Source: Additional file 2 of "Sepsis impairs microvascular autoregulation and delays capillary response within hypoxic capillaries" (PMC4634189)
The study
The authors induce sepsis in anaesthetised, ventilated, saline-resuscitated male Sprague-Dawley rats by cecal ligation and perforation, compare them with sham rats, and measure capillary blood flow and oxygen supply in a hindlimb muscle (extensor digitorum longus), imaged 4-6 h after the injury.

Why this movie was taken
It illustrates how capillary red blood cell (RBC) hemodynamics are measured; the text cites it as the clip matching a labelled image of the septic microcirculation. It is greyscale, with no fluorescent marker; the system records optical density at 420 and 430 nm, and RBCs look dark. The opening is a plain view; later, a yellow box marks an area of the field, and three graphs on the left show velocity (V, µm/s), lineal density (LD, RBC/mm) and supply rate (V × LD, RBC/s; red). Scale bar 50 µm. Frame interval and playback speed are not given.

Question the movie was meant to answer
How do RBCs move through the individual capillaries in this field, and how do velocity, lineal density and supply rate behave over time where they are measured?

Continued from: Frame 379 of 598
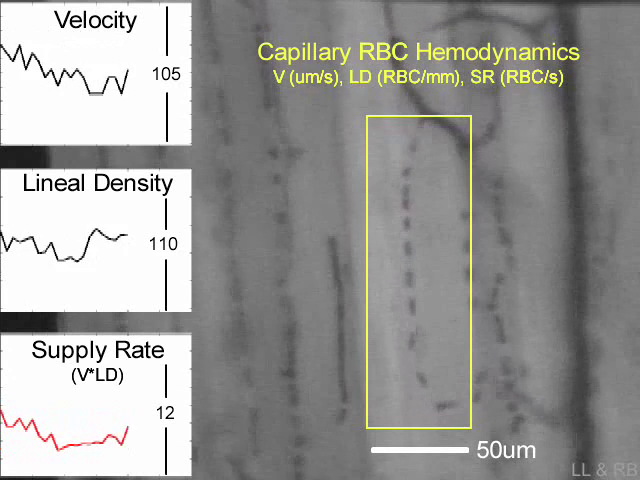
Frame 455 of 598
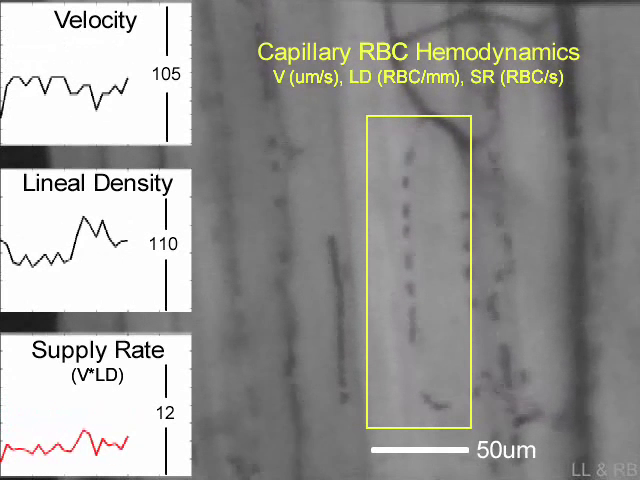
The measured capillary stays in its slow, low-delivery state, and one dense cluster of red cells raises delivery only briefly. Velocity touches the 105 mark, then drops to its lowest level of this slow phase while lineal density is mostly easing, so extra cells cannot explain that slowing; a fall in driving pressure or downstream resistance is likelier. Velocity then recovers to a plateau just below 105, but density lingers at a low, keeping supply rate down. Next, closely spaced cells enter from the feeding vessel and density jumps well above 110. Supply rate makes a small peak, cut short as velocity dips, and velocity recovers as density falls. This again fits a cell-load effect with dense clusters.

At the mid-muscle column, the tip cells slide out to nearly 20 µm from where they had rested, round a bend, and then return within a few frames. Their return coincides with the capillary beyond the column abruptly flowing again. The column's body stays put, so it behaves like a plugged or pressure-balanced segment open to pressure changes at its lower end. Probably an upstream interruption lowered pressure there and was then released.

The neighbour also begins to creep again around then, with its outflow still crowded, and cells beyond that junction now move away from it. The adjacent row remains fixed.

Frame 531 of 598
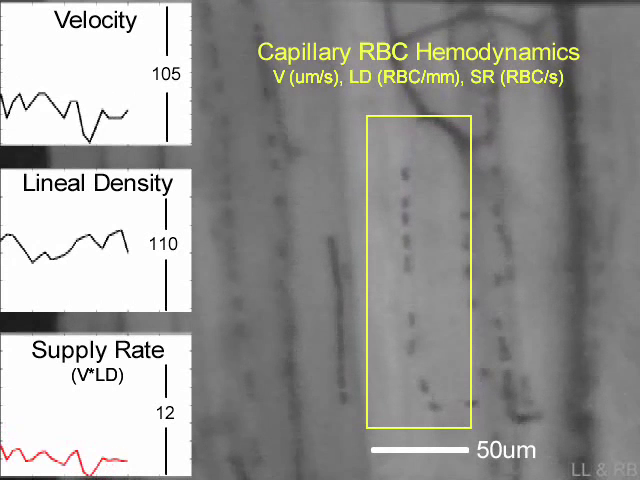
The measured capillary slows further, and its red cell delivery sinks to the lowest of this slow phase. Velocity slips in uneven steps away from the 105 mark, plunges once, then only partly recovers; the cells themselves almost crawl during the plunge. Lineal density merely rises and falls around 110, so supply rate follows speed down, bottoms with the plunge and levels off low. The two sharpest velocity dips coincide with modest density crests, so cell load may matter even without dense clusters when driving pressure is low. That cannot explain the overall decline, which more likely reflects a smaller pressure difference along this path.

Cells still round the bend and cross to the neighbour, but a short group now leaves plasma behind it at the inlet. The neighbour creeps ever more slowly and stops again, with cells waiting in its upper stretch, and the crowd at its outflow thins into a line. Because speed does not recover with this clearing, crowding there is less likely to be the main brake. The neighbour fading as the measured capillary slows points to lower pressure in the feeding vessel they share. The mid-muscle column and adjacent row remain fixed.

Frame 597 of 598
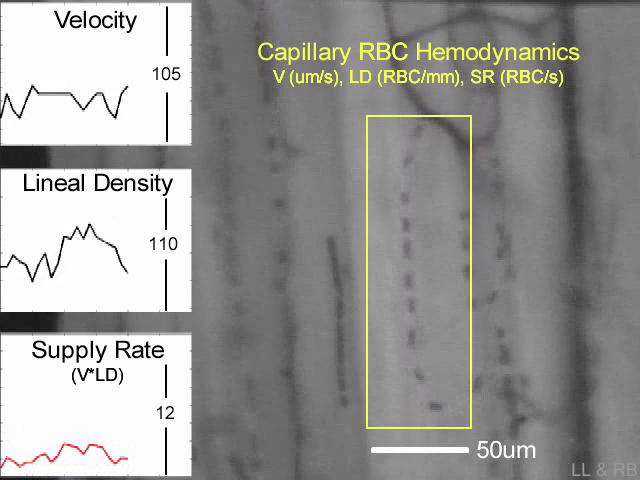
The measured capillary recovers slightly from its lowest delivery, but the gain fades as red cell density falls again. Velocity first climbs unevenly to a plateau below the 105 mark while lineal density drops, so supply rate barely changes. Density then jumps above 110 as closely spaced cells fill the upper capillary, lifting supply rate into a modest hump. Velocity stays flat through that jump, dips near the density crest, and dips again as density falls. My cell-load explanation therefore looks inconsistent here; driving pressure may matter as much.

A long plasma gap passes up the feeding vessel and out through the connecting branch to the wide vessel, slower than the first such gap, so flow in the feeding vessel itself has probably weakened. Cells still enter the inlet, but only separate cells round the bend and most of the cross-branch is plasma. The neighbour stays almost stopped apart from a short late advance, while its outflow still passes a changing cluster of cells. The body of the mid-muscle column and the adjacent row remain fixed to the end, so flow beside them never visibly clears these local stops, whose cause the movie cannot identify.

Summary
Capillaries beside these muscle fibres carry oxygen in red cells that pass in single file, so delivery depends on cell speed and number per length. Times are frame numbers; cell movement per frame compared with the velocity trace suggests about 30 frames per second, so roughly 20 s. The measured capillary draws cells from a feeding vessel, runs along the fibre, bends, and drains through a cross-branch to an outflow shared with its neighbour. From about frame 66 that outflow visibly reaches the wide vessel, which flows the opposite way and is very probably a venule. Delivery surged by frames 29-35, slowed to a trough by 43, then partly recovered with clustered cell entry through 63. Cells briefly slowed near 97; the off-scale velocity rebound afterward is probably a tracking error. Dense clusters followed before 151. Flow was steadiest by 227, became uneven by 303, and fell below the 105 µm/s mark by 379. Supply was lowest near 511, with a small, fading gain by 597. The neighbour stopped and restarted repeatedly: still until about 50, again about 137-187 and much of 312-390, and almost still after 515. Its segment beyond the outflow reversed direction. The body of the mid-muscle column and the row of cells beside the measured capillary stayed in place throughout.

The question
Mostly, for one capillary. Red cells move singly or in trains through the measured capillary, in stop-and-go fashion through its neighbour, and show no visible passage through at least two segments (compare frames 1, 43, 227 and 597). In the measured capillary, velocity stays mostly above 105 µm/s until about 340 and ends mostly lower. Lineal density fluctuates around 110 RBC/mm without a matching lasting decline. Supply rate varies around, and mostly a little below, 12 RBC/s until about 303, then falls. Speed sets its long-term course (correlation 0.82 after frame 109), while density explains more of its short fluctuations (0.62, against 0.43 for speed). The trace break by 39 and the spike near 100 limit interpretation. Only one capillary is graphed, without a sham comparison. Stopped, intermittent and reversing capillaries side by side are also reported in this muscle in another rat sepsis model [PMC9012880].

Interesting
1. A column over 80 µm long stays fixed roughly 35 µm from flowing cells, yet cells at its lower tip slide out by nearly 20 µm and return (365-420), while the capillary beyond it nearly halts (from about 363) and restarts (413). The column is thus probably plugged or pressure-balanced but open to pressure changes at its lower end. I am confident of the movement, not of the cause. Labelling platelets, fibrin and leukocytes, and altering perfusion pressure, would help separate these.

2. Clusters and plasma gaps arise at the inlet and largely keep their spacing along the fibre. Plasma gaps also travel from the feeding vessel through the connecting branch to the wide vessel. Junction sharing probably sets short-term oxygen supply; I am fairly sure of the pattern, less of its cause. Tracking cells and plasma in all three junction branches would test this.

3. Speed and density are only weakly opposed over short times (correlation about -0.35), and the long slowing occurs without more cells, so driving pressure probably matters more than cell load. The fading neighbour and, in the companion clip of the same frames, entering cells whose oxygen saturation falls from above to below 50% fit weaker supply upstream. My confidence is moderate. Measuring arteriolar diameter and flow with all the capillaries it feeds would test this.

